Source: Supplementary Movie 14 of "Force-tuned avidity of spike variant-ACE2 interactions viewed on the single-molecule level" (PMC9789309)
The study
The authors use high-speed atomic force microscopy (AFM), single-molecule force measurements and simulations to compare Spike trimers of the Wuhan-1 reference strain, the Delta and Omicron (B.1.1.529) variants and a glycan-site mutant. Each trimer has three receptor-binding domains (RBDs), a central domain and a stalk.

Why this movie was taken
It belongs to a set (Movies 14-19) of Delta and Omicron Spike used to measure RBD movement. From its place in the set it is probably Delta, apparently without ACE2; the caption confirms neither. Purified protein made in HEK cells lies on mica in buffer; no cells are filmed. Colour is AFM height (presumably brighter = higher), not fluorescence. Left: AFM movie. Right: the same movie with manually tracked points and their paths drawn over time. Red, green and cyan are probably the three RBDs and blue the central domain, but the colours are not labelled. Printed clock 0 to 74.846 s, 206 frames, about 0.37 s apart. Scale bar 20 nm.

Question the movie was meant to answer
Do the RBDs of this Spike variant move relative to its centre, and if so how far and in what way?

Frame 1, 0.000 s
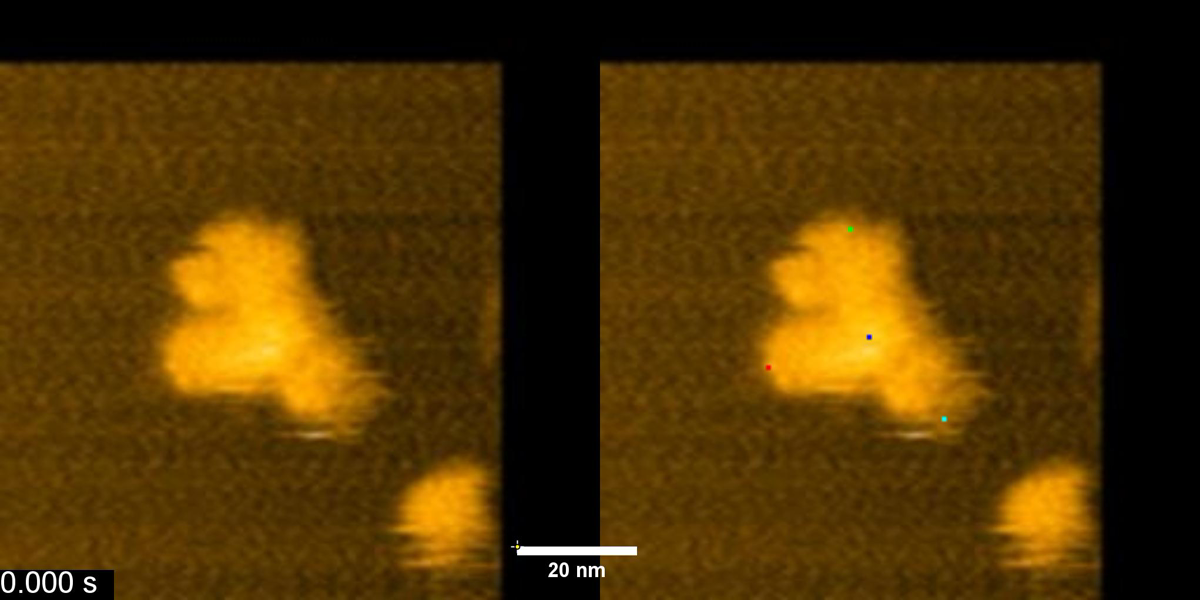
The object is a single SARS-CoV-2 Spike trimer, probably Delta and apparently without ACE2, adsorbed on mica in buffer. On a virion, the stalk anchors Spike to the membrane, and the three RBDs hinge between "down" positions packed against the trimer apex and "up" positions that expose the ACE2-binding surface. The more freely an RBD moves, the more chances it has to meet a receptor and the more sites a multivalent contact could use. The experiment asks how far each RBD travels from the central domain while the protein is held on a surface.

At the start the trimer lies open: three arms spread from a taller core, and each tracked tip sits roughly 18 nm from the central point. That is wide for a compact Spike head, but later work with this kind of assay reports RBD tips 10-40 nm from the centre of Wuhan-1 Spike, about 20 nm on average, with trimers chosen that lie stalk up and RBDs on the mica [PMC13528683]. If this one lies the same way, S2 and the stalk probably add to the core's height. In that work a glycan mutant favouring down RBDs stayed closed on mica, so adsorption alone need not open the trimer. The arm pointing toward the neighbouring particle has a frayed, streaked edge, suggesting that it shifts between scan lines, although tip drag could do the same. A fourth, untracked lobe could be an N-terminal domain, so RBD identity remains an inference. One frame cannot yet show displacement.

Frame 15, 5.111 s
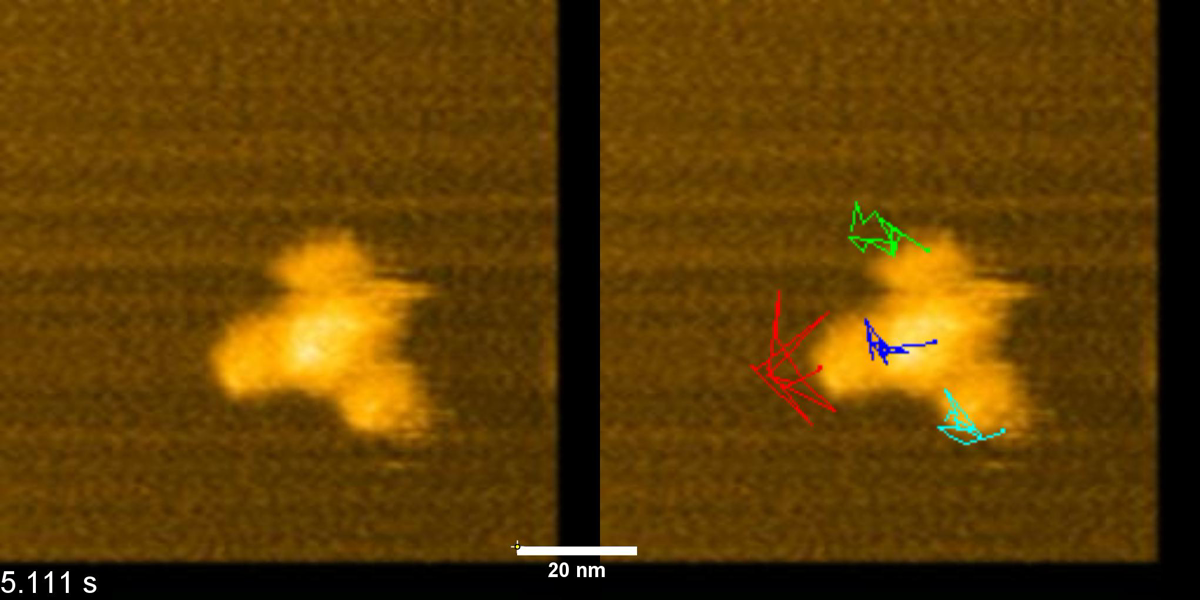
The trimer behaves as three flexible arms of unequal mobility around a persistent core. The arm facing away from the neighbouring particle ranges most: its track spans about 14 by 22 nm, against roughly 7-13 nm per axis for the core and the other two. It blurs into streaks around 1.8-2.9 s, shows a defined lobe at 3.3 s, folds in against the body at 3.7 s so that no separate lobe remains, and is out again by 4.0 s. It probably detached from the mica, swung between scan lines and settled again, perhaps nudged by the tip. Its earliest large jump is less certain, because the untracked lobe beside it lost its separate outline and could have been tracked in its place.

The late shift of about 8 nm shared by all four points follows the image border, so it is realignment of the scan, not trimer movement. Relative to the core, the upper arm ends about 3 nm closer, the ranging arm about 2 nm farther out, and the third almost unchanged. The highest region moves from the upper lobe back to the core, suggesting reversible rearrangement, though none of this shows up/down RBD switching.

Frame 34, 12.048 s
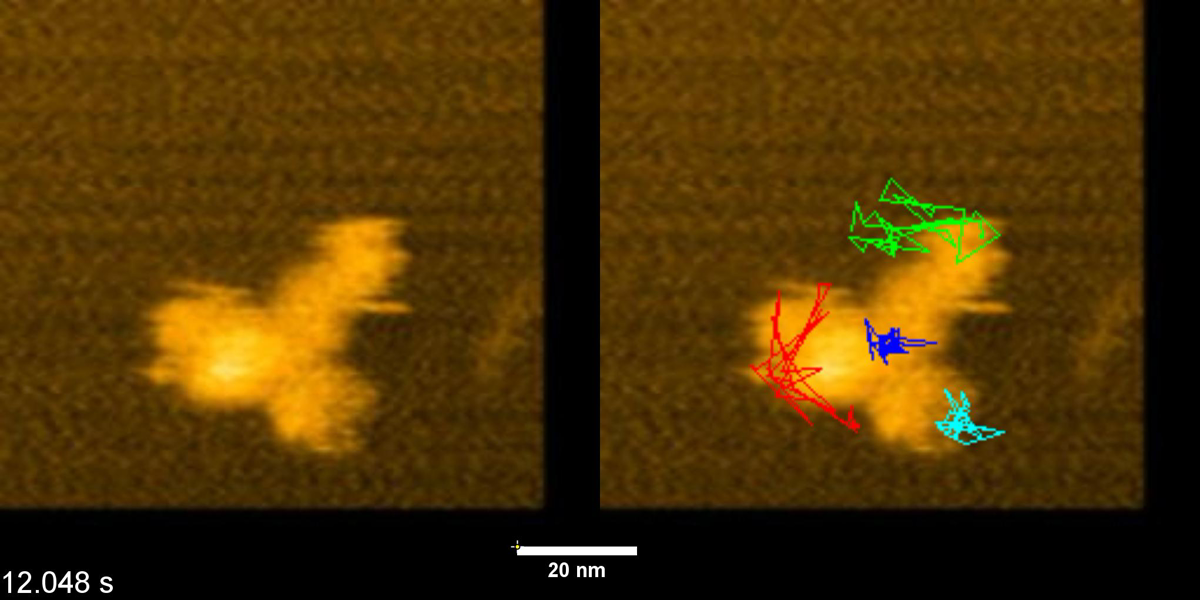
Two of the trimer's arms now swing widely while the third stays put, so mobility is no longer confined to the ranging arm. The upper arm first folds against the ranging arm, then reaches out by 7.3 s, stands upright at 8.8 s, shortens by 11.0 s and stretches sideways again, ending roughly 25 nm from the tracked core, against about 15 nm at 5.1 s. Its track now spans about 25 by 13 nm. The ranging arm swings down beside the third arm by 8.8 s and returns by 12.0 s.

Both arms turn the same way, then back, while the third arm keeps its earlier range, which argues against rotation of the whole trimer. They may be coupled through the core, or alternately lose and regain mica contacts. An RBD hinge normally moves only a few nanometres, so this reach probably involves a larger part of S1, a splayed protomer or the stalk. When the arms merge at 6.2 s, their identities are uncertain.

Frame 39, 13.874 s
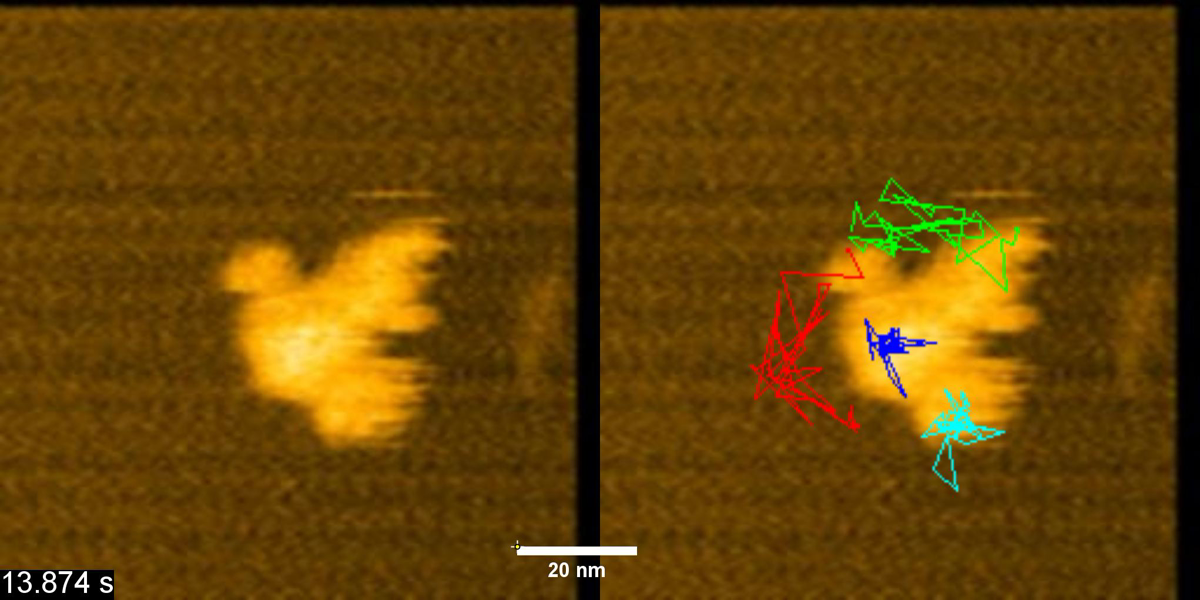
The ranging arm now swings around the core toward the upper arm, while the third arm keeps its direction. It points away from the neighbouring particle at 12.4 s, has risen by 13.1 s, and breaks into streaks at 13.5 s. By 13.9 s it reappears as a rounded knob about 18 nm from the tracked core, roughly a quarter-turn from its start. It probably lost mica contact, moved faster than the scan lines could follow, then settled at a new site; tip push remains possible, and its identity across the blur is inferred.

The upper arm stands upright, then leans sideways by 12.8 s and stays extended while the ranging arm keeps moving. This weakens strict coupling through the core. The roughly 10 nm excursion shared by the core and other two arms around 12.8 s, when dark lines cut the particle, soon reverses, so it is whole-particle slippage or image misalignment, not RBD motion.

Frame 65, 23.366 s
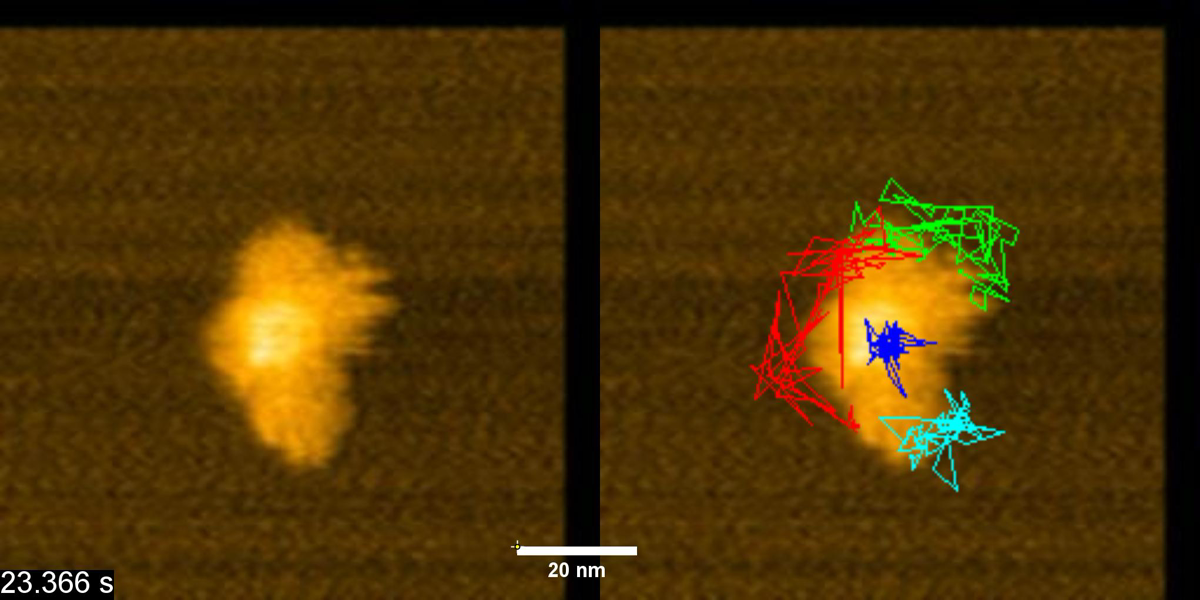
The trimer keeps its three-armed plan while the arms pivot around a steady core, which stays the highest part. The ranging arm has essentially kept its new sector since 13.9 s, so the quarter-turn behaves like a long-lived change, perhaps held by fresh mica contacts. The one abrupt 22 nm out-and-back line in its track could be a brief swing or a tracking slip.

The upper arm closes against it by 17.2 s, stands beside it as a distinct lobe at 18.6 s, opens away by 20.1 s and points sideways by 21.9 s. It then frays, probably moving between scan lines.

The third arm, earlier steady, shifts by roughly 25° toward the sector the ranging arm vacated, at a nearly unchanged 17 nm from the core. All three arms have now turned the same way, by unequal angles, so partial whole-trimer rotation is less excluded than I suggested at 12.0 s. Sideways swinging of this size on mica still reveals nothing direct about RBD up/down opening.

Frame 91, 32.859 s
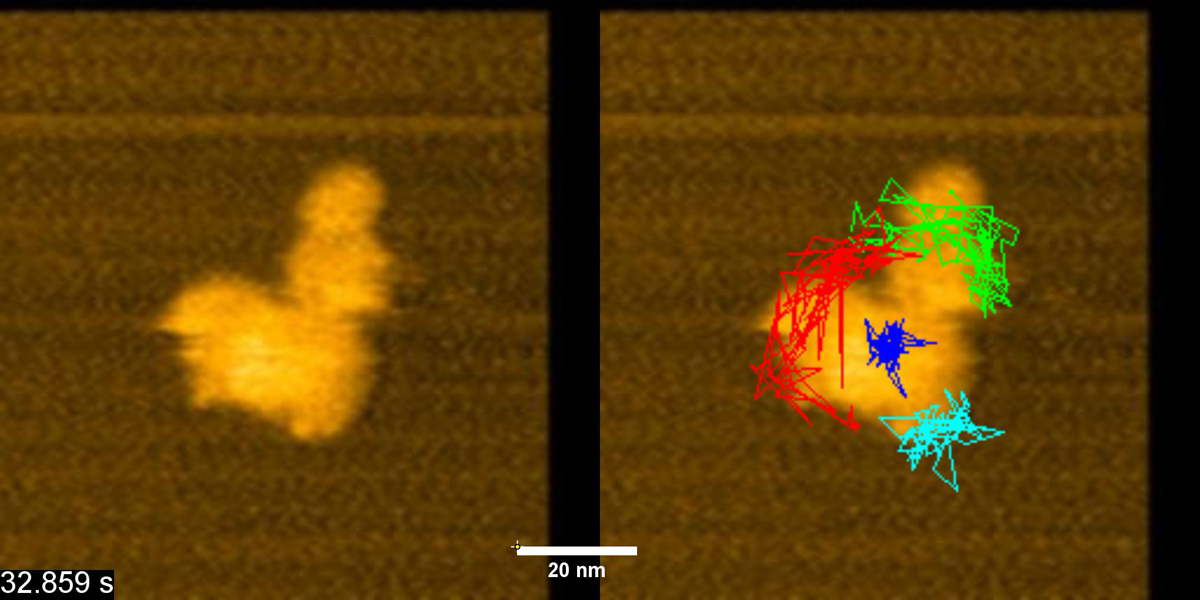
The trimer's two mobile arms keep switching between blurred and settled states, and the upper arm now extends into a two-part chain. It frays into fast streaks at 24.8 s, points sideways by 26.7 s, blurs upright at 28.1 s, then returns sideways. A rounded knob on a neck at 31.4 s becomes two lobes about 12 nm apart by 32.9 s, the outer one roughly 28 nm from the tracked core. Two folded S1 domains, perhaps RBD and NTD, may have separated along a flexible linker, but tip pulling, a splayed protomer or a captured fragment could look similar.

The ranging arm swings away from the upper arm by 26.7 s, back toward its earlier sector, and frays repeatedly between 29.6 and 32.1 s, with calmer scans in between, before pointing outward again. Its quarter-turn was therefore a reversible stay of about 12 s, fitting temporary mica contacts. The third arm keeps its direction but looks blunter and a few nanometres shorter, so the arms are not simply rotating together.

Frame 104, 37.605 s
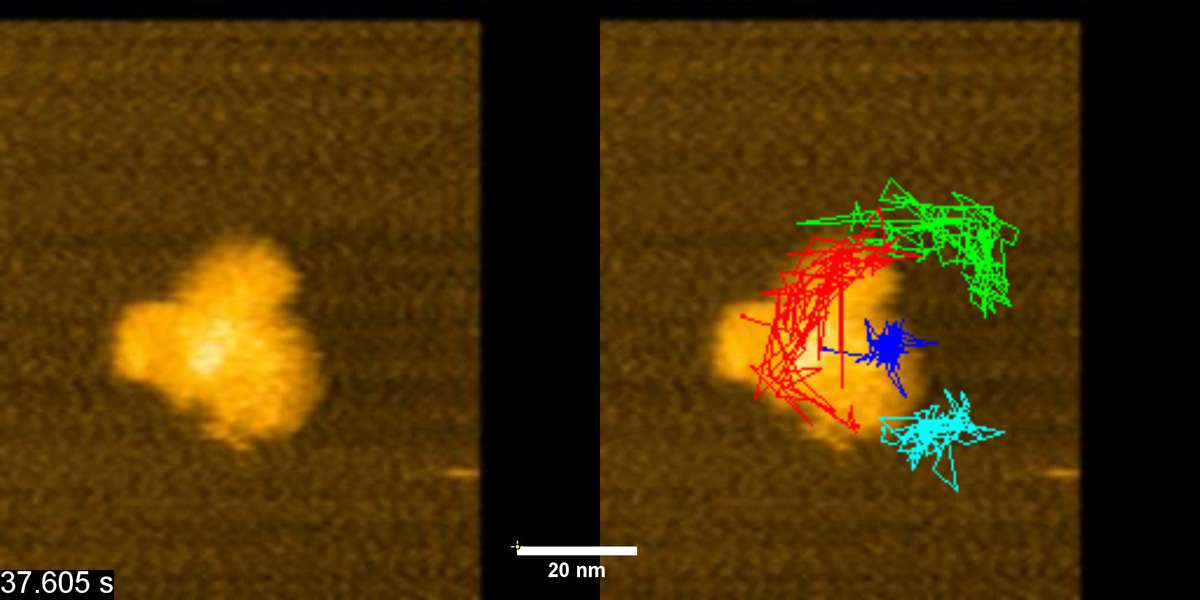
The trimer's extended upper arm swings across to the ranging arm's side and back before drawing in, leaving a compact three-lobed particle. Its two-lobed chain becomes a smooth rod by 33.6 s and tilts sideways by 34.3 s. Between 35.1 and 35.4 s it turns roughly 65° in one scan, its tracked tip ending about 26 nm from the core above the ranging arm, and by 35.8 s it is upright again. It remains long until 36.9 s, then shortens to a blunt lobe by 37.6 s. The chain was thus a brief, reversible extension, which favours folded domains on a flexible linker or splayed protomer over lasting tip damage, though unseen loss of a captured fragment remains possible.

The ranging arm throws thin streaks more than 40 nm from the core at 35.1 s, probably tip drag or a brief detachment, is poorly defined while the upper arm lies over its side, then narrows to a spike before becoming a rounded knob. With both arms disturbed, arm identity at 35.4 s is inferred. The high central spot fades at 35.1 s and returns afterwards, so material may be shared between core and arms; changing tip force could also explain this.

The final jump of about 9 nm away from the tracks matches a shift of the image border, so it is realignment, not trimer movement.

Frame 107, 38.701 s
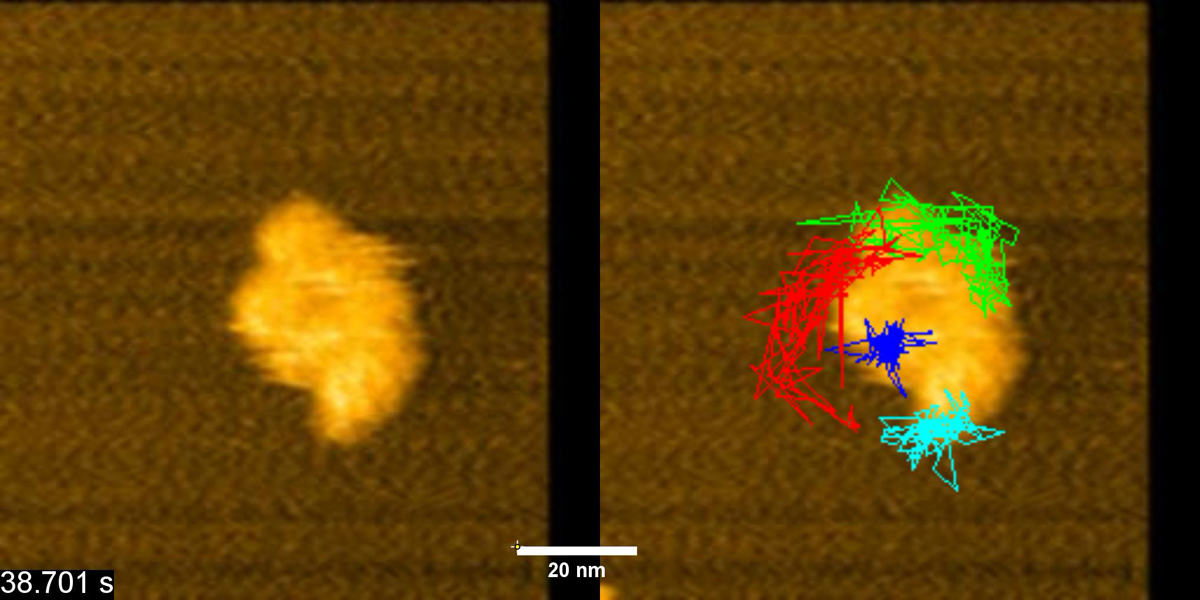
The trimer's compact form is short-lived: within one frame the arms loosen again. By 38.0 s the upper arm has stretched, lengthening the particle from about 35 to 44 nm, while the ranging arm's rounded knob breaks into streaks. It is still frayed at 38.3 s, then becomes a blunt bulge against the core by 38.7 s, so it probably let go of the mica, moved faster than the scan lines and folded inward; tip drag remains possible. Streaks also appear along the upper arm's outer side, perhaps a loosely held domain sampling sideways positions.

The third arm stands out as a narrower lobe again, its tip still in its usual sector. The single central peak gives way to height near this arm's base, then to patches across the body, fitting reshuffling of domains around the core, although tip force could contribute. The final return of about 10 nm toward the tracks follows the image border, so it reverses the earlier realignment.

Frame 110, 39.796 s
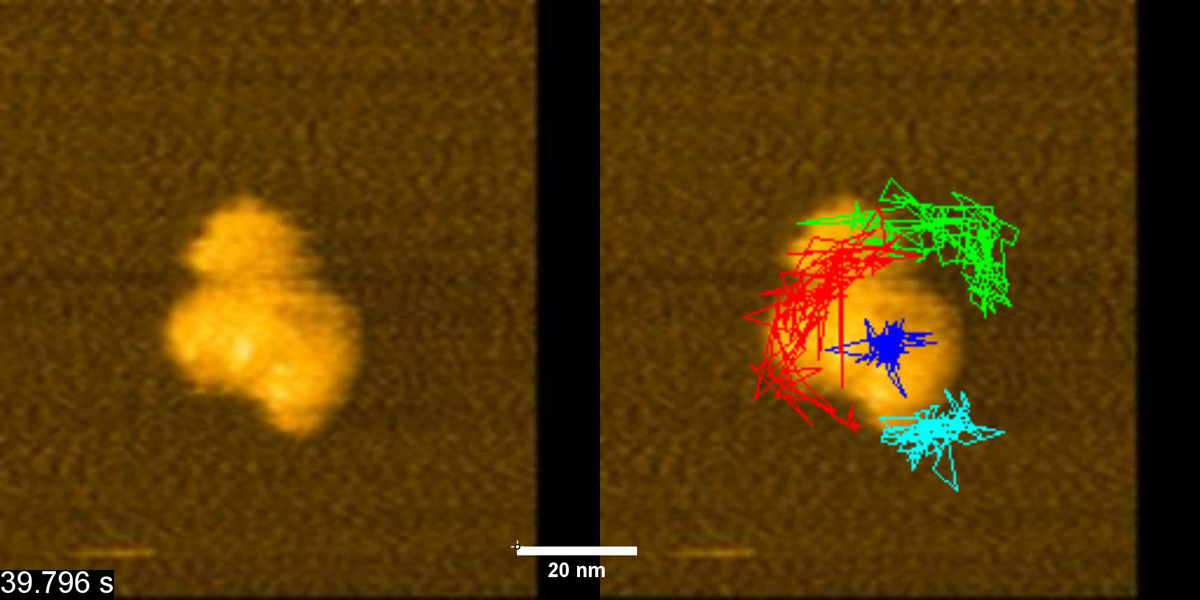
The trimer settles from its frayed state back into clearly divided domains around the core, within about a second. The upper arm first narrows into a lobe at 39.1 s, broadens into the body at 39.4 s, then stands apart as a rounded knob above a waist at 39.8 s, probably a folded S1 portion on a flexible connection. The waist lies along a scan line, so motion between lines may exaggerate it.

The ranging arm rounds up, narrows to a point with a thin streak, then becomes a broad lobe with a new high spot near its base. It probably regained a mica contact, with domains stacking beside the core. The third arm stays short and steady, and the streaks on the flank below the upper arm fade into a smooth shoulder.

All parts shift together by about 9 nm at 39.1 s while the image border barely moves, so this is whole-trimer sliding or a scan offset, not RBD motion.

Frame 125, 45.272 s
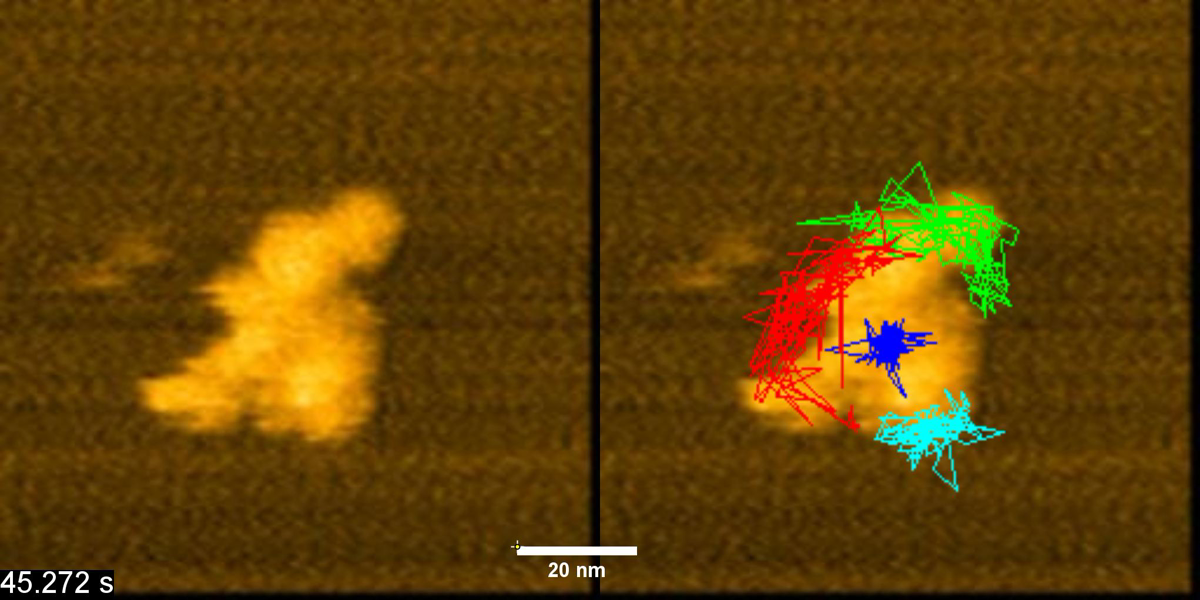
The trimer spreads open again, with its two mobile arms pivoting in opposite directions, which rules out simple whole-particle rotation here. The upper arm first shoots straight out at 41.3 s as a chain of knobs, its tracked tip about 32 nm from the core, farther than at 32.9 s. One scan later it has shortened and leans away from the ranging arm, a turn of about 50° in all. It merges into a compact, several-peaked body at 42.4 s, extends as a knob on a thin neck at 43.4 s and ends as a two-lobed chain with its outer edge about 30 nm from the core. Chain-like extension thus recurs, which supports folded domains on a flexible linker and weakens loss of a captured fragment. The gap at its base at 44.5 s follows a scan line and closes again, so rapid motion fits better than detachment.

The ranging arm turns later, between 43.4 and 44.5 s, toward the third arm, after a thin outward spike at 43.8 s that tip drag could produce. By 45.3 s it is a narrow arm reaching about 23 nm from the core, probably stretched between core and a mica contact. The third arm keeps its sector. Faint material beside the trimer could be a loosely adsorbed molecule or fragment; its origin is unclear.

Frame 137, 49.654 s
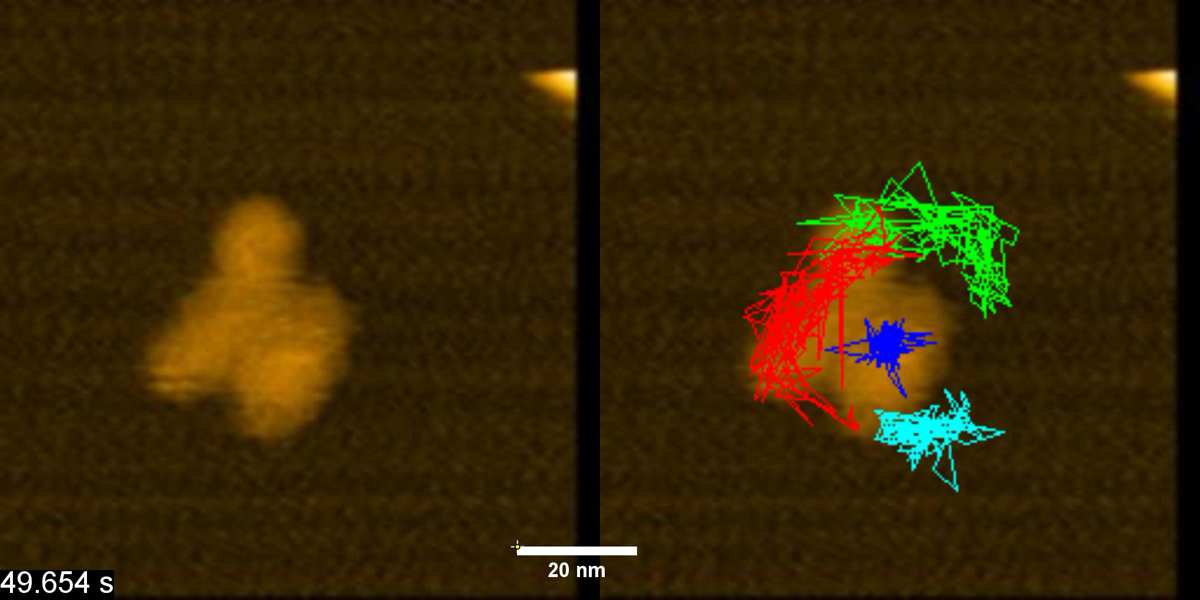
The trimer undoes its recent opening: within about 0.7 s the upper arm swings some 50° back toward the ranging arm, its two-lobed chain drawing in to a single lobe, while the ranging arm turns up to meet it. Both move by 46.0 s as the core holds, so the extended chain is again a short-lived state, probably folded domains recoiling on a flexible linker once a mica contact breaks.

The upper arm then keeps its sector, merging briefly into the body at 46.7 s, fraying at its tip around 48.2 s and ending as a rounded knob on a waist. The ranging arm breaks into streaks at 46.7-47.5 s, regains a pointed lobe by 48.2 s, then turns partly back down by 49.7 s without the upper arm following, which again argues against rigid coupling. The third arm stays short and broadly downward-pointing.

The faint material nearby changes position and later disappears, fitting a loosely adsorbed fragment. The trimer's final dimming probably reflects height rescaling as a taller particle enters the scan, not flattening.

